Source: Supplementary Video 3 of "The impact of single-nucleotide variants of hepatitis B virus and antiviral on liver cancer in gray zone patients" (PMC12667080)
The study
The authors follow patients with chronic hepatitis B and sequence the pre-S/S region of their virus. They also put hepatitis B virus (HBV) plasmids, wild-type or mutant, into cultured human Huh7 liver cancer cells and examine mitochondria and metabolism.

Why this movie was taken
It belongs to a live-imaging series comparing empty vector, wild-type HBV and mutants. If it is Video 3, the cells were transfected with preS2ΔMT TW1138, a mutant of a genotype C clone. MitoTracker Red labels mitochondria (red). Single-panel live-cell confocal microscopy; the printed clock runs from 0 to 900 s. The legend of Video 1 states 50 frames at 2-min steps, which does not match this clock. Scale bar 10 µm.

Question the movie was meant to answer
What shape are the mitochondria in these transfected cells, and how, if at all, do they move or change shape over time?

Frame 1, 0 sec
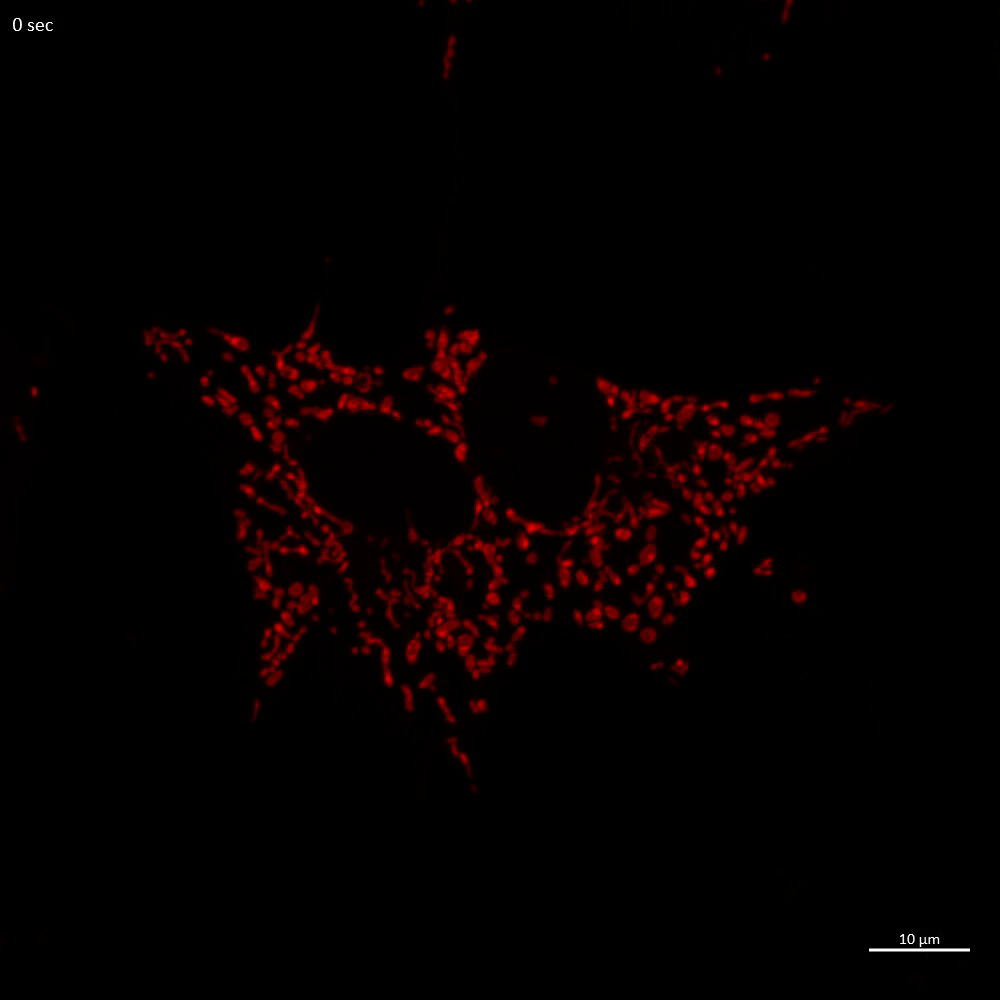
The mitochondria of these Huh7 liver cancer cells are already mostly fragmented as filming starts. Short rods and round or oval bodies, typically about 1.5 µm long and 0.9 µm wide, fill the cytoplasm, with only a few thin tubules, mainly beside the nuclei. Mitochondria normally balance fusion (mitofusins, OPA1) against fission (DRP1), while microtubule motors distribute them; shape and position follow energy demand and stress. In other studies, HBV drives DRP1-dependent fission in Huh7 cells (PMC3855539), and pre-S2 mutant surface proteins are retained in the ER and stress it (PMC5029631), which could reach mitochondria through ER contacts. The experiment asks whether a viral variant, probably preS2ΔMT TW1138, alters this balance.

MitoTracker enters mitochondria driven by their membrane potential, so the clear labelling suggests they were polarised when loaded. Two large ovals almost free of mitochondria are probably nuclei, belonging to one binucleate cell or two touching cells; no membrane marker decides which. Mitochondria also line up in the tapering protrusions, probably along microtubules. Several swollen-looking bodies have dim centres, which could mean rings, curled tubules or swelling with displaced cristae. Mutant effect, transfection stress and light damage cannot be separated here: nothing marks viral expression, and a single frame cannot show whether fission is still under way.

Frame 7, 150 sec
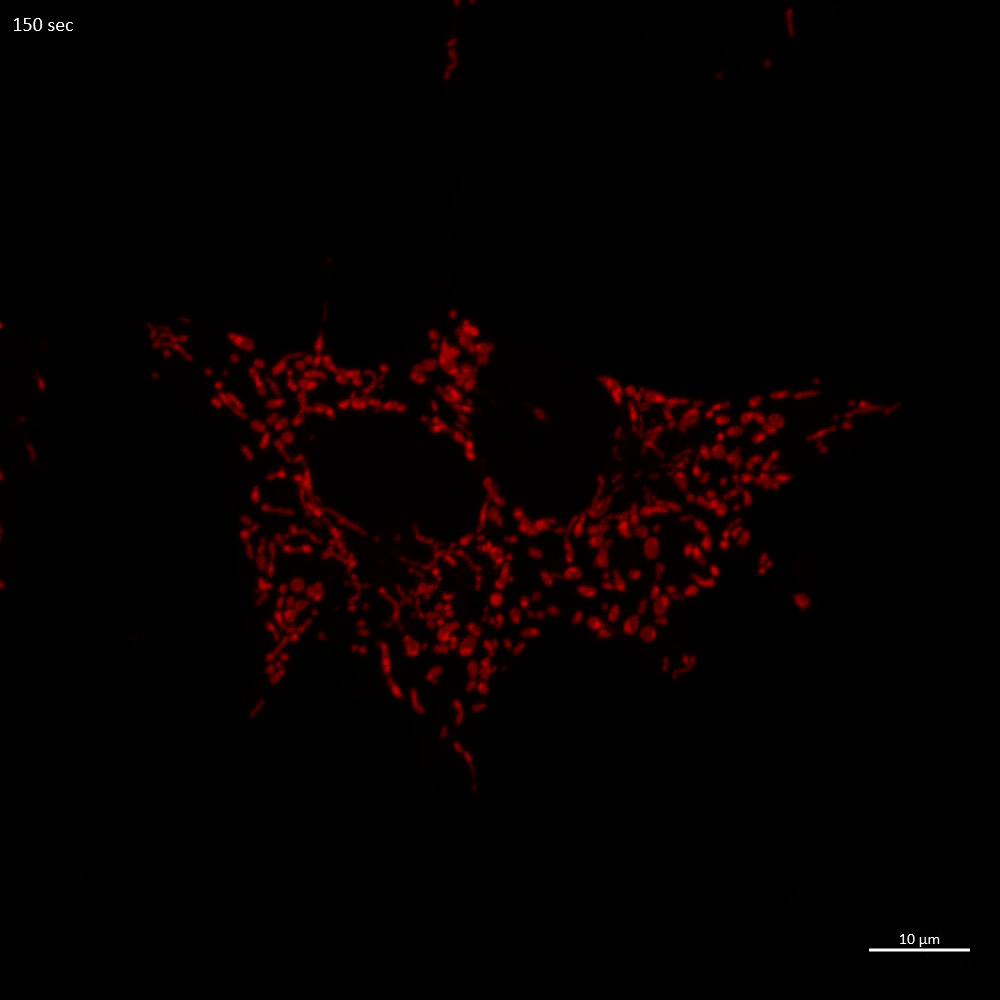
The mitochondria keep rearranging locally while the population stays mostly fragmented: over 150 s most rods and ovals shift by up to about 1-2 µm and change neighbours, with no net flow toward the nuclei or the cell edge. Such shifts fit tethered mitochondria jostled by cytoplasmic motion or brief motor pulls, though fast runs could be missed between frames.

The clearest event is in the fine process above the left-hand nucleus. One mitochondrion reaches into it and draws out a tail, beaded by 50 s; by 150 s a 2 µm length is joined to its parent by a faint thread at most. A motor pulling the tail outward while the membrane constricts could explain this early candidate for division, although a thin link may escape detection.

The long rod beside the lower protrusion straightens and becomes beaded while staying near 6.8 µm, so it changes form without clearly growing. Beyond the right-hand cluster, a compact clump loosens into a curved tubule, so some compact bodies are folded mitochondria. The large ovals persist without obvious swelling. MitoTracker remains inside the mitochondria, arguing against abrupt, widespread depolarisation, although some MitoTracker Red dyes stay bound after potential falls.

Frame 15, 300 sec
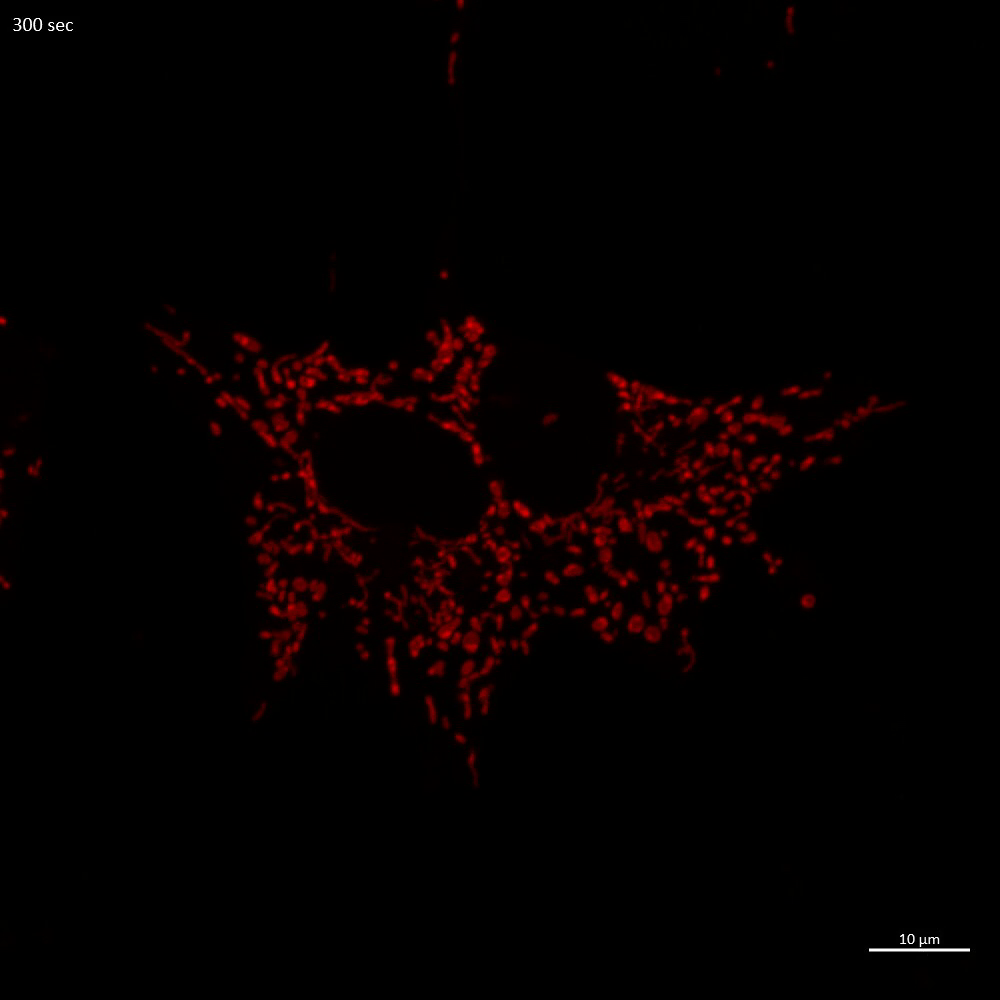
The mitochondria combine local jostling with two directed runs. A small body at the top of the cluster between the nuclei moves about 4 µm outward into the thin protrusion, mostly between 200 and 250 s, then stalls. In the fine process above the left-hand nucleus, the tail is clearly free of its parent by 200 s and travels outward, reaching about 3 µm beyond its 150 s position by 300 s, while the parent draws back into the cluster. Outward runs along narrow processes are probably kinesin pulling on microtubules. The tail's departure makes pinching off from its parent, followed by transport, more likely than a passing focal change.

In the upper-left protrusion, a tangled group becomes a nearly straight file, through sliding or joining end to end along a shared track. A short tubule below the right-hand nucleus becomes beaded and then appears as separate bodies, another candidate fission, though focal drift could break its outline too. The long rod beside the lower protrusion is beaded but stays in one piece, so constriction need not end in division. Short bodies and large ovals still dominate without clear further swelling: these mitochondria are fragmented but transport-competent. Whether the viral variant drives this cannot be told here.

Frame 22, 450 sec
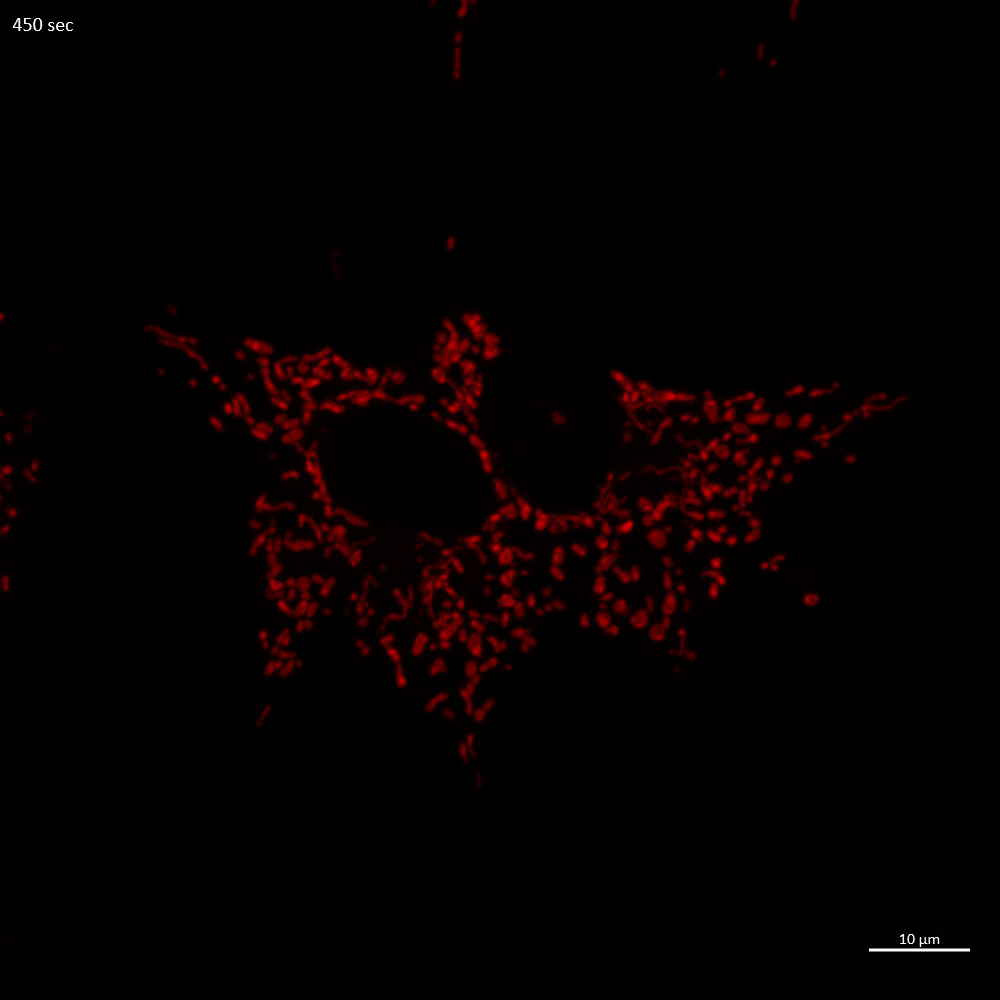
The mitochondria keep travelling while their fragmented form holds, and the small body in the thin upper protrusion now shows motion in both directions. It moves about 2 µm outward by 350 s, slips back about 0.8 µm by 400 s, then goes about 2 µm outward by 450 s. An outward bias with short reversals fits a mitochondrion carrying both kinesin and dynein, with kinesin winning more often.

In the fine process above the left-hand nucleus, the detached fragment travels on and meets a dim body near the tip by 350-400 s. They form a continuous line nearly 3 µm long, which could be fusion or simple end-to-end contact. In the upper-left protrusion, the nearly straight file separates into staggered strands, favouring mitochondria that slid together over stable end-to-end fusion.

The beaded rod beside the lower protrusion bends but remains whole, so its constrictions have not led to division over this interval. Mitochondria draw closer along the strip between the nuclei, while the thin tubule beneath the left-hand nucleus looks more broken; contact or focal shifts could mimic fusion and fission here. The large ovals neither swell clearly nor disperse, so the population's shape stays roughly steady despite constant rearrangement.

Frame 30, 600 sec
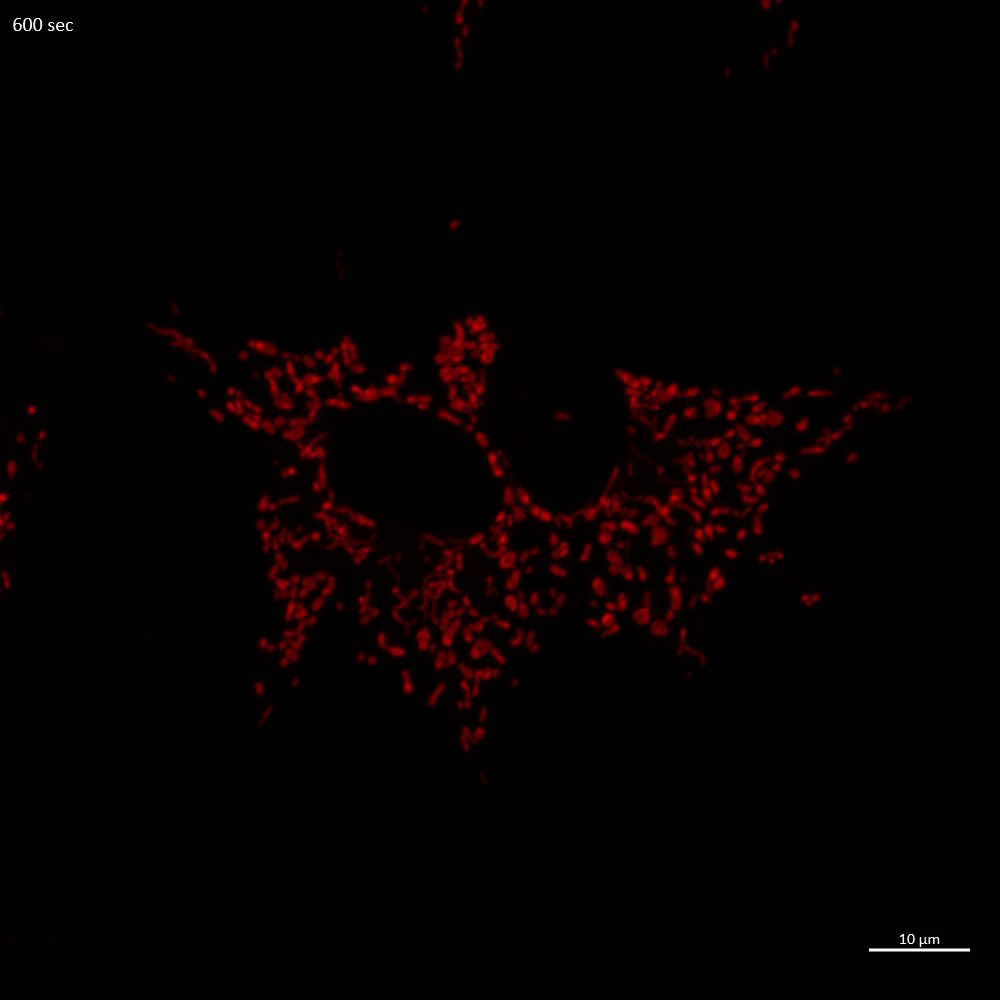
The mitochondria now give the movie's best evidence of fission. The beaded rod beside the lower protrusion, about 6.5 µm long, holds together at 500 s. By 550 s it has parted about a third of the way from its lower end, and by 600 s it appears as a curved upper body about 4 µm long and a separate short rod of about 2.5 µm, with a gap of nearly 2 µm between them. The products together account for the parent's length and move apart, which makes division, probably DRP1-driven, more likely than focal fading; an end-to-end contact letting go could look similar. Its earlier constrictions may therefore have been a prelude to division, here into unequal parts.

Transport also continues: the small body in the thin upper protrusion slips back about 0.8 µm by 500 s, then advances about 2.6 µm by 600 s. An isolated round body beyond the right-hand cluster has a dim centre at 500 s, stretches into a dumbbell by 550 s and shows three small lobes at 600 s. A curled or clustered mitochondrion opening out fits this better than simple swelling. Thin tubules persist around the nuclei, and several large ovals remain. Division on this scale barely alters the population, which stays mostly fragmented.

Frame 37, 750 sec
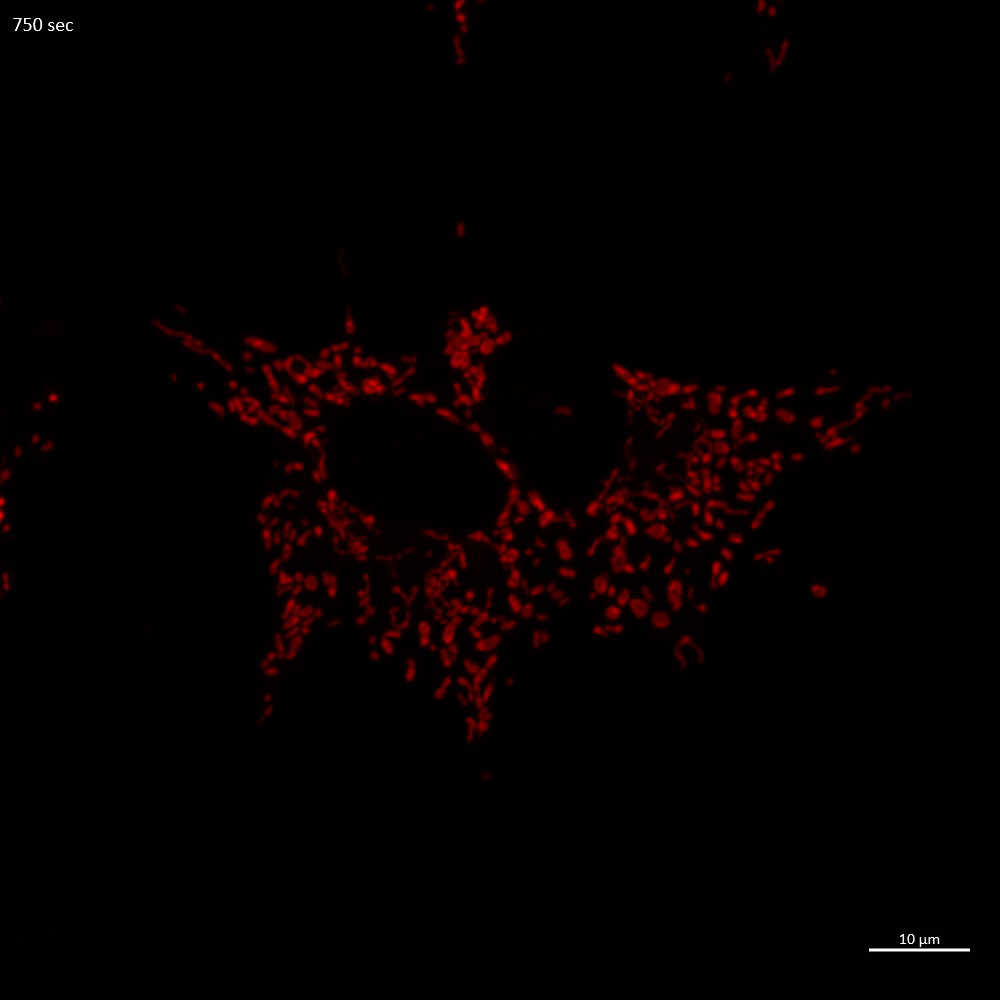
The two candidate fission products beside the lower protrusion stay apart, which strengthens the case for true division. The short rod keeps its length of just over 2 µm, its centre about 4 µm from that of the upper body, which bends into a hook by 700 s. Two ends in brief contact or a focal flicker would less readily give such lasting, independently moving pieces. Deeper in the protrusion, other mitochondria crowd together.

Elsewhere, shape changes are mostly bending and curling. Beyond the right-hand cluster, a forked thin tubule rearranges gradually and by 750 s forms an open horseshoe about 2-3 µm across. The lobed isolated body nearby is compact again, with a dim centre, by 750 s. Together these favour curled tubules as the source of some dim-centred bodies, although several large ovals persist and swelling remains possible for those.

Transport is switching state. The body in the thin upper protrusion stops advancing and ends about 0.5 µm back toward the cell, perhaps through loss of kinesin engagement or a brief dynein pull. In the fine process above the left-hand nucleus, the joined line comes apart at 650 s, favouring contact over stable fusion. Another mitochondrion stretches into this process by 700 s and leaves the cluster by 750 s. The population remains mostly fragmented and retains MitoTracker.

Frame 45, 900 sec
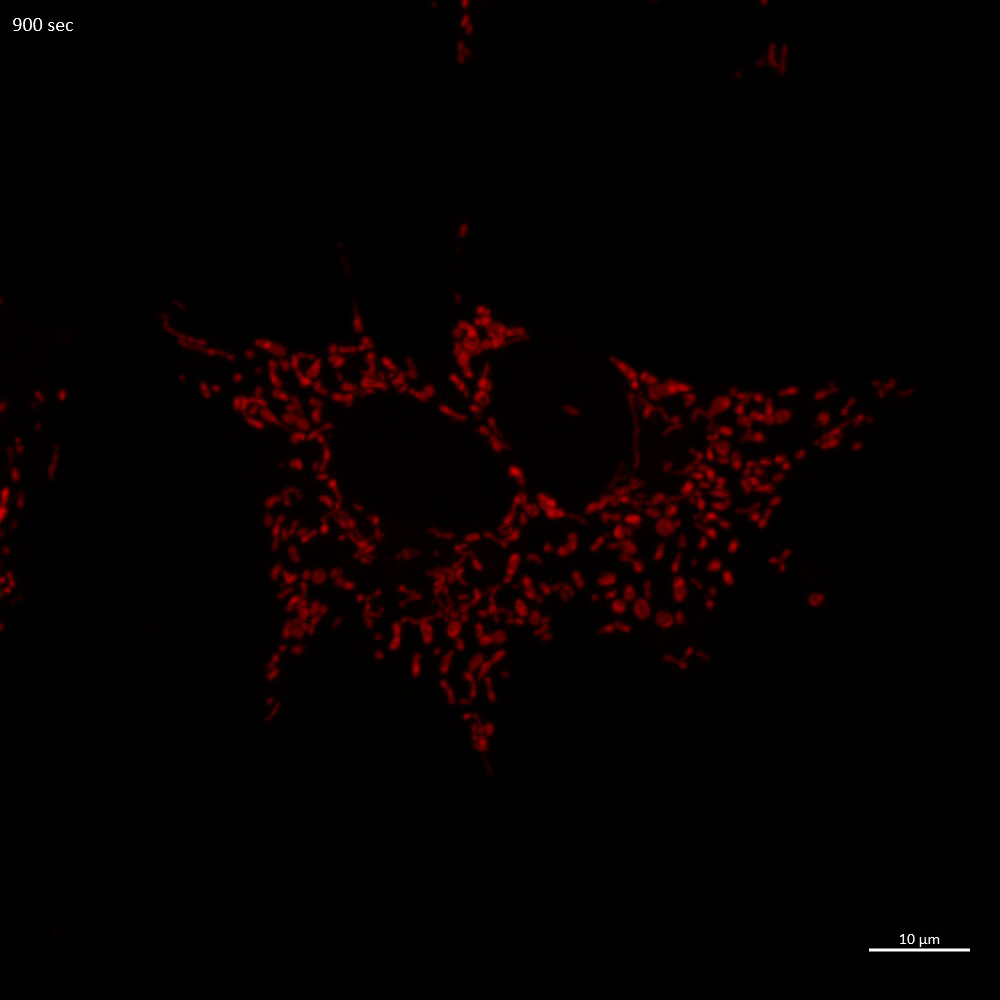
The mitochondria end the movie still mostly fragmented, but individual ones continue to reshape. Beyond the right-hand cluster, the horseshoe opens between 800 and 850 s into a flattened, branched zigzag, so its curl was reversible rather than a step toward a sealed ring. Along the edge of the right-hand nucleus, a row of beads becomes a continuous thin tubule about 7 µm long in the last frame, a candidate for fusion or stretching, although entry into focus could look the same. Another thin tubule reaches about 4 µm from the strip between the nuclei across the right-hand one by 850 s, passing above or below it. The candidate fission products beside the lower protrusion remain separate.

In the thin upper protrusion, a body appears about 2.6 µm nearer the cell at 850 s, then near its former position at 900 s. If it is the same mitochondrion, it reversed twice, as expected when kinesin and dynein alternate. A second, dimmer body leaves the cluster behind it and edges outward by about 1 µm. The mitochondrion in the neighbouring fine process makes no further progress.

Several large ovals persist without clear swelling. MitoTracker dims only gradually, as bleaching would cause, and stays in the mitochondria. Over 900 s, fragmentation looks like a dynamic steady state; these frames cannot assign it to the viral variant.

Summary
Mitochondrial shape in these Huh7 cells reflects a balance of fusion (mitofusins, OPA1) and fission (DRP1), while kinesin and dynein move mitochondria along microtubules. The mitochondria are mostly short rods and round or oval bodies, about 1.5 by 0.9 µm, from 0 to 900 s, with a few thin tubules near the nuclei.

Individual mitochondria keep changing. One small body leaves the cluster between the nuclei (200-250 s) and travels about 8 µm along a thin protrusion by 600 s, with short backward steps from 400 s, probably as kinesin and dynein alternate. In a neighbouring fine process, a mitochondrion's tail comes free (150-200 s), runs outward and touches a body near the tip, but separates again at 650 s. A beaded 6.5 µm rod beside the lower protrusion splits into two unequal pieces (500-550 s) that stay apart to 900 s, a likely fission. A branched tubule unfolds, curls into a horseshoe by 750 s and reopens by 850 s. A row of beads beside the right-hand nucleus looks continuous at 900 s, a candidate fusion or stretching. The population's shape barely changes. MitoTracker dims gradually by about 13%, as bleaching would cause, without spreading into the nuclei, so there is no sign of abrupt collapse.

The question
The movie answers the descriptive question well for shape and movement. All frames show a mainly fragmented population with several large ovals. Most mitochondria shift locally, while two make longer runs along narrow processes. Reversible curling is well supported. Fission is likely for the rod and plausible for the tail; fusion is unproven, because a single optical plane cannot separate joining from contact or entry into focus.

The movie cannot show whether the viral variant causes this state: its identity is inferred and expression is unmarked. Companion movies, identified by file order, argue for caution. Empty-vector and wild-type HBV cells also carry many short mitochondria, with typical length-to-width ratios of 1.75-2.05 against 1.75-1.9 here. The vector cell shows more thin tubules, and its mitochondria are slightly narrower, but each movie shows only one or a few cells. In other work, HBV fragments Huh7 mitochondria relative to tubular controls (PMC3855539), to a degree that depends on the HBx genotype (PMC11092329). If the printed clock is wrong, all speeds change.

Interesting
1. A pair of large ovals, about 1.5-2 µm across, below the right-hand nucleus remains together from 0 to 900 s, while the tubule nearby curls and opens. The ovals may be swollen, tethered mitochondria, distinct from curled tubules. Persistence is fairly certain; swelling is not. Z-stacks, electron microscopy and a potential-sensitive dye (TMRM) would test this.

2. A single mitochondrion stays within the outline of the right-hand nucleus throughout and moves with it as the cell or field shifts by about 3 µm. It could sit in a nuclear groove or be held above or below the nucleus. The association is clear; its position in depth is unknown. Z-stacks with DNA and lamin labels would show it.

3. Both long runs begin with small mitochondria entering narrow processes, one of them a tail that seems to have pinched off its parent, while nearby mitochondria stay clustered. Fission, or release from ER or actin tethers, may free small pieces for transport. This is a guess from two mitochondria. Tracking many mitochondria against size, with microtubule and ER labels, nocodazole and DRP1 inhibition, in empty-vector and wild-type HBV cells, would test it.

